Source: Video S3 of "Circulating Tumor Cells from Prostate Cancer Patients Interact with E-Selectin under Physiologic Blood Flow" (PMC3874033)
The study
The authors collect blood from men with metastatic prostate cancer, label the circulating tumor cells, and perfuse them through microtubes coated with E-selectin, an adhesion protein of blood vessel lining, or over cultured human endothelial cells, to study how the tumor cells behave under flow.

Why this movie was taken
It shows one patient's sample flowing through an E-selectin-coated microtube (300 µm), with no endothelial cells present. The mononuclear blood cell fraction was labelled with J591-488, a green-fluorescent antibody against PSMA, a prostate cell surface protein; labelled cells appear bright in this greyscale, single-panel view. Whether leukocytes were first depleted from this sample is not stated. Stated wall shear stress for patient samples is 0.6 dyn/cm²; flow direction is not given. The film is stitched from several consecutive 45 s recordings of the same sample at different times, so there may be jumps between clips and the printed clock may not run continuously. Scale bar 20 µm.

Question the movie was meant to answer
How do labelled cells from a patient's blood behave at an E-selectin-coated surface under flow?

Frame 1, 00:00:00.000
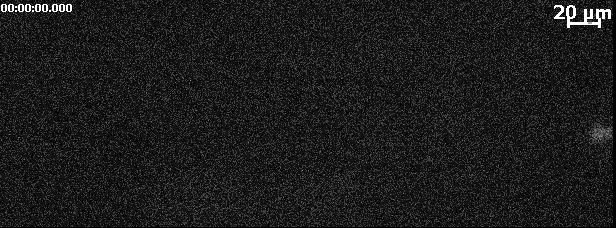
A PSMA-positive cell, probably a circulating prostate tumor cell, is at or near the E-selectin-coated wall, but one frame cannot say whether it is rolling, stuck or drifting past. J591-488 marks PSMA on the cell surface, and a single dim, soft-edged body, roughly 15 µm across, sits at the edge of the field. The rest of the wall holds no clearly labelled cell. Unlabelled blood cells would be invisible here, so the surface need not be bare.

In vessels, inflamed endothelium displays E-selectin, which binds sialylated, fucosylated glycans such as sialyl Lewis x on leukocytes. These bonds form and break quickly. Under flow, new ones form at the front of the cell as old ones at the rear let go, so the cell rolls far more slowly than the fluid. Some tumor cells carry similar ligands, which may help them leave the blood during metastasis.

With no endothelium, the tube isolates that step, since chemokines and integrin ligands from endothelial cells are missing. At 0.6 dyn/cm², and assuming water-like viscosity, an unbound cell near the wall should travel a few hundred µm/s and cross this field in a second or two. Much slower travel would indicate adhesive braking, and its steadiness would reflect bond turnover.

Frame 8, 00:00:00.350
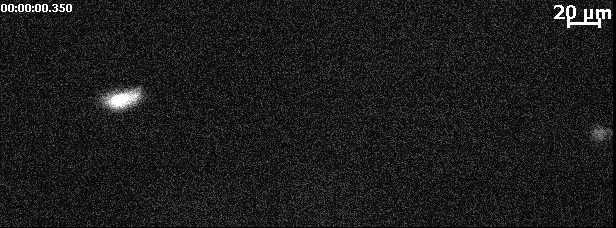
The PSMA-positive cell seen at the outset is held at the wall: it has not visibly moved in 0.35 s, so free drift is ruled out. Rolling at a few µm/s would be hard to detect yet, and non-selectin sticking remains possible.

Flow carries other labelled cells past it, away from its edge of the field. A brighter cell covers about 70-80 µm every 50 ms, roughly 1.5 mm/s, too fast for rolling. A fainter one speeds up from about 1.5 to 2 mm/s, and a very diffuse one earlier moves at roughly 3.5 mm/s. This ordering fits flow that is fastest mid-tube: assuming water-like viscosity, the bright cell rides roughly 25-30 µm off the wall, beyond the reach of selectin bonds.

In its last step the bright cell slows slightly, to about 1.3 mm/s, while it sharpens and brightens. It may be approaching the wall or beginning to tether, though tumbling or a shift in focus could also contribute; its next displacement should help decide.

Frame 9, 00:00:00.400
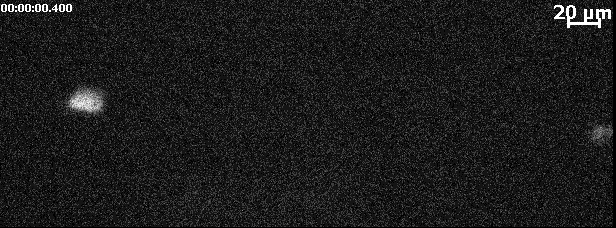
The bright PSMA-positive cell brakes abruptly. It is still displaced in the flow direction but covers only about 22 µm in 50 ms, an average of roughly 450 µm/s, about a third of its earlier speed. That average cannot separate near-wall drift from fast travel that ended partway through the interval, so it does not yet say whether the cell is held.

Settling cannot explain the drop, because a cell sinking at perhaps 10 µm/s would descend less than 1 µm in 50 ms. A first, short-lived E-selectin tether is a plausible cause, but so is a collision with the wall or with an unlabelled cell already held there. The cell also turns dimmer and blunter, which fits tumbling on contact, though less motion blur and a focus change could add to it. My earlier estimate that it rode 25-30 µm off the wall now looks doubtful; contact would mean it was closer, and then the local flow was faster than the stated shear predicts.

The cell at the field's edge shows no resolvable downstream movement, so it remains held.

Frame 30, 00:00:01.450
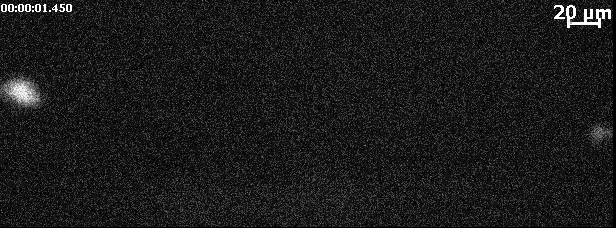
The bright PSMA-positive cell was captured at the wall for about a second, then broke loose. From 0.4 to 1.35 s it crept only about 5-6 µm downstream, roughly 6 µm/s, tens of times below the near-wall speed of an unbound cell. A passing collision, which I had left open, would not hold it that long, so adhesion is now the better reading. It also rounded, from about 19 by 13 to 17 by 16 µm, and its axis turned gradually as it crept, which fits slow rotation about its attachments, as in rolling. In a companion recording from this study, labelled MDA cells on E-selectin at 1 dyn/cm² roll at up to about 6 µm/s, so this creep is in the rolling range.

It then gave way in two steps: about 4 µm by 1.4 s, then about 28 µm in the next 50 ms, near 560 µm/s, which means free travel. Probably only a few E-selectin bonds held it, some failed first, and the last broke under drag before new ones formed ahead. Its brightening and elongation suggest tumbling on release. Nonspecific sticking, or capture by an unlabelled cell, remains possible.

The dimmer cell stays essentially put, so its hold is firmer.

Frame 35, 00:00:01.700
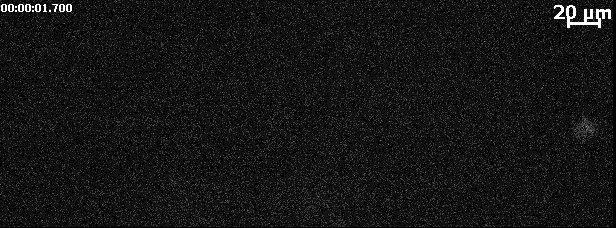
The bright PSMA-positive cell has escaped into the flow. It was gone by 1.5 s, and to leave the field within 50 ms it must have moved at least about 23 µm, so roughly 450 µm/s or more. That continues the fast travel seen at release, so its last adhesions have broken and no new ones caught it within view. Its sequence is therefore complete: fast approach, about a second of slow creep, release.

The dimmer body does not give way. It holds its place to within half a micrometre until 1.65 s and then appears about 9 µm downstream and 3-4 µm sideways at 1.7 s, but the whole scene darkens by about a quarter in the same instant and the images begin to arrive in identical pairs. That marks a join between recordings, so the shift probably reflects a slightly moved field rather than broken bonds. If it is the same body, it stayed attached across the gap, which points to very firm adhesion or to a deposit fixed to the tube.

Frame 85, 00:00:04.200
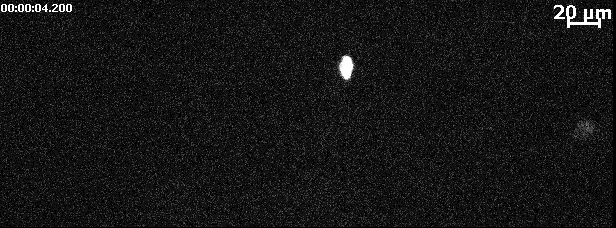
A second bright PSMA-positive cell brakes in stages and is caught at the wall. It enters at about 500 µm/s between 1.9 and 2.0 s, falls to about 200 µm/s, then to about 130 and 40 µm/s by 2.4 s. As it slows it sharpens and its outline shrinks from about 16 µm across to about 9 by 15 µm, and it drifts about 20 µm sideways. That fits a cell nearing the wall while E-selectin tethers add up, rather than one sudden stop, although contact with unlabelled cells could also brake and deflect it. It then creeps about 5 µm in small hops by 3.8 s, near 4 µm/s, with no resolvable advance afterward. A fainter labelled cell passes it at 300-330 µm/s, so flow continued while the bright cell was held.

E-selectin bonds probably now outlast the drag, though nonspecific sticking remains possible. The cell is longer across the flow than along it, and near 3.5 s its outline briefly widens and shifts before settling back about 2 µm, which fits rocking on its attachments better than steady rolling.

The dimmer body stays put for 2.5 s.

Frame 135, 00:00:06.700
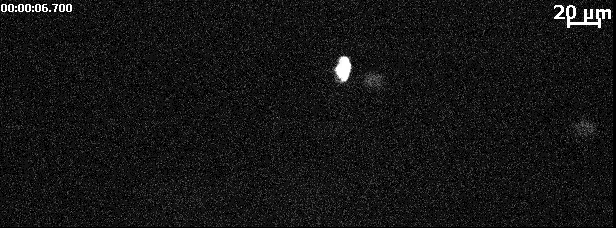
The bright PSMA-positive cell stays held at the wall while fainter labelled cells show briefer interactions around it. Until about 6.2 s it makes no resolvable advance; by 6.7 s it has moved roughly 2 µm, and a small bulge at one end swings from its upstream to its downstream side. Probably drag rocks it about attachments that still hold.

One faint cell pauses near the upstream edge from about 4.7 to 5.3 s, creeping only a few µm, then lets go and leaves at roughly 300-450 µm/s. Two others stream past during that pause at about 350-500 µm/s, so flow had not stopped: this is capture and release. A more diffuse cell follows at about 650 µm/s, probably farther from the wall. Another faint cell enters near 6.0 s at about 300 µm/s and slows steadily, to about 70 µm/s by 6.7 s, as it comes within about 20 µm of the held cell. Tethering could brake it, but so could sinking toward the wall or slower flow close upstream of the obstacle.

The dim body at the field's edge stays arrested throughout. These fainter cells may carry less PSMA or lie out of focus. Some could be leukocytes that bound antibody nonspecifically, and leukocytes also bind E-selectin, so their behaviour is weaker evidence about tumor cells.

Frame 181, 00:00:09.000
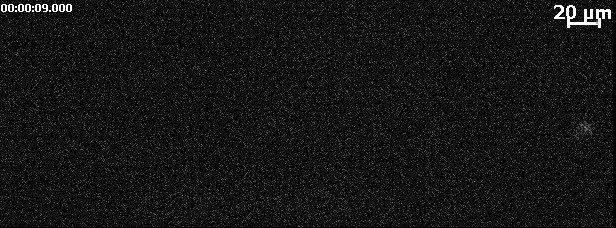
The bright PSMA-positive cell stays arrested at the E-selectin wall until at least 8.95 s, even when another labelled cell brushes along its side. It shifts less than about 3 µm, with no steady advance, and its small end bulge comes and goes, so its attachments probably hold as a group while it wobbles.

The faint cell that had been slowing reaches it near 6.8 s, slides along its flank at roughly 50-90 µm/s for about 0.3 s, and then pulls away, speeding up to 250-330 µm/s. Because it recovers so fast, contact with the held cell, or the slow flow beside it, may have braked it as much as E-selectin did. At 7.8 s it stops abruptly downstream, creeps only about 4-5 µm until 8.65 s, then lets go: it moves about 17 µm by 8.7 s and is out of view by 8.8 s. This is a short capture and release, with the bright cell still held as a reference.

At 9.0 s the bright cell vanishes from mid-field within one image while the scene darkens, which would need over 2 mm/s and is therefore a join between recordings, not a release. The dim body has barely moved, so it is firmly stuck, or may be a fixed fluorescent deposit.

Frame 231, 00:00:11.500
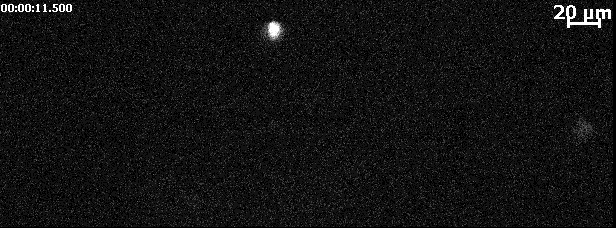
A third bright PSMA-positive cell enters from upstream, skims the E-selectin wall and is abruptly captured. From 9.4 to 11.1 s it travels about 205 µm at a fairly even 110-130 µm/s, then advances less than 1 µm by 11.5 s. It stopped just before 11.1 s, with no gradual slowing resolved.

For a cell about 10 µm across, unbound near-contact speed at this shear is roughly 150-200 µm/s, so this cell may have been nearly free, perhaps braked by fleeting E-selectin bonds. Its outline keeps changing orientation and brightness in transit and settles once held, which fits tumbling along the wall and presenting different faces to the surface until one holds. Its sideways drift of about 10 µm, then partly back, suggests uneven wall contact or bumps against unlabelled cells.

At arrest, several E-selectin bonds probably formed together, though nonspecific sticking remains possible. A barely detectable body keeps drifting downstream at about 50 µm/s through the time of arrest, so flow continued. The dim body remains fixed.

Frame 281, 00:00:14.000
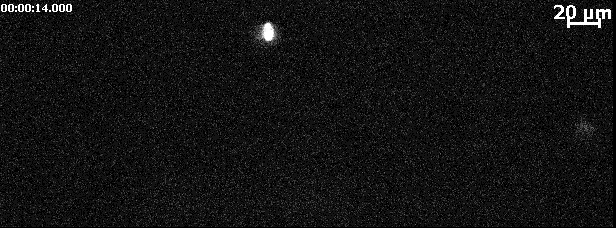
The third bright PSMA-positive cell stays captured on E-selectin but takes one short step downstream and settles again. It holds still until 11.9 s, moves about 3 µm downstream and 1-2 µm sideways by 12.35 s, at 7 µm/s or more, then advances less than 1 µm through 14.0 s. The average, about 1.5 µm/s, is roughly a hundredfold below near-contact free speed.

Probably a few upstream bonds failed under drag and the cell pivoted forward about the others until new attachments caught it. It ends narrower along the flow and longer across it, about 7 by 12 µm, and keeps that outline while stationary, which fits a partial turn rather than sustained rolling. Slippage on a nonspecific attachment would look similar.

No clearly labelled cell passes here, so continued flow cannot be checked independently, and the long pause alone does not measure bond strength. The dim cell remains fixed.

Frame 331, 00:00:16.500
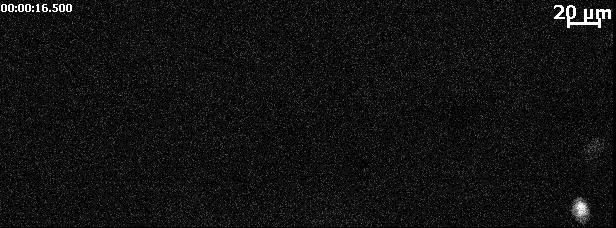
The third bright PSMA-positive cell, held for about 3 s, lets go and rejoins the near-wall stream. It moves about 7 µm downstream and 4 µm sideways by 14.4 s, rounding up as it goes, which fits pivoting off its attachments. It then travels at about 105, 120 and 130 µm/s over successive stretches. A free cell this size reaches flow speed almost instantly, so the gradual rise suggests fleeting tethers becoming rarer, or the cell lifting slightly. Its return to roughly its approach speed shows that flow persisted and that the pause was reversible adhesion, probably a small cluster of E-selectin bonds that failed together. As it leaves, a faint labelled cell crosses at about 300 µm/s, so the bright cell was still among the slower, near-wall travellers.

From 15.9 s another bright cell, about 10 by 14 µm in outer outline, is already at the wall near the upstream edge and stays still through 16.5 s. Its capture was not seen, because at that instant the faint cell vanishes from mid-field and the dim body appears about 7 µm upstream and 12 µm sideways, against the flow. This is a join between recordings with a shifted field. The dim body's persistence through it favours something fixed to the tube.

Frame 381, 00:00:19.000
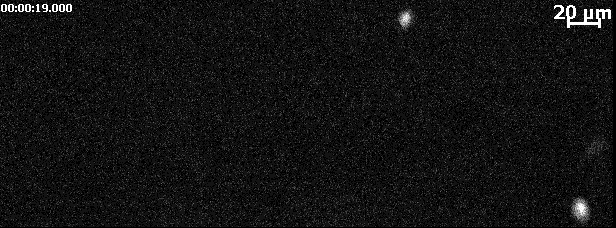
Two PSMA-positive cells now behave differently on the same E-selectin surface: one stays arrested while a fourth bright cell travels slowly past it. The arrested cell near the upstream edge shows no resolvable advance for nearly 3 s. The newcomer enters at 16.6 s, slows from about 80 to 30 µm/s near 17.1 s, then keeps to about 45-60 µm/s until it stops at about 18.95 s, having covered about 120 µm and drifted about 11 µm sideways. Flow therefore continues, and the arrested cell is resisting drag.

The traveller moves at about half the third cell's speed or less, and well below the 120-200 µm/s expected of a free cell this size near contact. In related microtube work, cells below half the calculated free speed are counted as rolling (PMC3689911), so brief E-selectin tethers may be braking it. Its brightness and outline swell together at 17.6 and 18.7 s, about 55 µm of travel apart. If each pulse is one turn, a cell about 10 µm across turns more slowly than rolling without slip, which needs about 31 µm, so it may be skimming with loose contact. Two pulses cannot prove this, and a change in focus or slower flow in this clip could also contribute. The dim body stays fixed.

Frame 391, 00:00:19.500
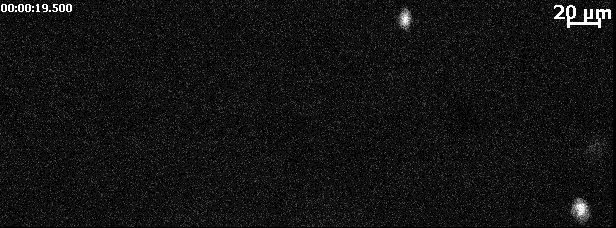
The fourth bright PSMA-positive cell has stopped on the E-selectin surface. At its earlier 40-60 µm/s it would have travelled another 20-30 µm, but it advances less than about 1 µm over the whole 0.5 s, so it was halted at or very near 19.0 s, with no gradual slowing seen here. Probably enough E-selectin bonds formed at once to outlast drag, turning fast, intermittent tethering into a firm pause.

While held, the cell loses its slight tilt and becomes narrower along the flow and longer across it, about 7 by 14 µm. That fits a small pivot as it settles on its attachments, not continued rolling.

The other bright cell and the dim body also stay put, and no clearly labelled cell passes. A brief stop in flow could therefore look the same, and nonspecific sticking remains possible. Renewed movement, or another cell drifting by, would help separate these.

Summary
In vessels, E-selectin forms short-lived bonds with cell-surface glycans, so a cell touching the wall can be braked, held and released by drag. Here, bright PSMA-positive cells, probably circulating tumor cells, mostly alternated between fast travel and near-arrest. The first stopped at about 0.4 s, crept at about 6 µm/s until 1.35 s, then tore free and left the field by 1.5 s. The second braked in stages from about 500 to 40 µm/s (1.9-2.4 s), crept about 5 µm, and stayed nearly arrested until its recording ended at 8.95 s, even when a faint labelled cell slid along it. The third approached at 110-130 µm/s, stopped by 11.1 s, stepped about 3 µm near 12 s, and left after 14.0 s at 105-135 µm/s. From 15.9 s one cell stayed held upstream while a fourth entered at 16.6 s, passed at about 45-60 µm/s and stopped near 18.95 s. Two fainter cells paused for about 0.5 and 0.9 s and let go. Small groups of bonds forming and failing together would explain these pauses. Recordings are joined at 1.7, 9.0 and 15.9 s, so disappearances and shifts there say nothing about adhesion. The dim body moved only at joins, so it is firmly stuck or fixed debris.

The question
Partly answered. Labelled cells interact with the coated surface reversibly: they slow, stop, shift slightly and sometimes let go. The best evidence is the third cell's approach, capture and release (9.4-15.8 s), because it leaves at nearly its approach speed. The first cell and two faint cells also show capture and release within one recording, and cells passing or held nearby show that flow had not simply paused. The first cell's creep (0.4-1.35 s) is the closest to slow rolling: labelled MDA cells on E-selectin in a companion recording, at 1 dyn/cm², roll at up to about 6 µm/s. Sustained, steady slow rolling like theirs is not clearly shown by the patient cells. Without an uncoated tube, E-selectin blockade or CD45 staining, the movie cannot prove that E-selectin causes the pauses or that every labelled cell is a tumor cell.

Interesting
Capture takes two forms: the third and fourth cells go from tens or hundreds of µm/s to near-arrest within about 0.1 s, whereas the second brakes over about half a second. Ligand clusters on the cell, patches of E-selectin, or different distances from the wall could cause this. I am fairly sure of the pattern, unsure of the cause. Mapping repeated stopping sites, imaging the coating and ligands, and filming faster would separate them.

Held cells are often longer across the flow than along it, about 9 by 15 µm for the second and 8 by 12-13 µm for the third and fourth. They may be elongated cells pivoting into a stable position, cells deformed by adhesion, or doublets. Confidence is moderate, since blur and saturation affect outlines. Nuclear and membrane staining with side-view imaging would test this.

The fourth cell brightens about once every 55 µm of travel. If that is one turn, it slips as it moves instead of rolling tightly. Confidence is low, with only two pulses. Tracking a surface mark on cells co-stained for PSMA, CD45 and sialyl Lewis x, with E-selectin blockade, would show whether bonds or flow alone set its pace.

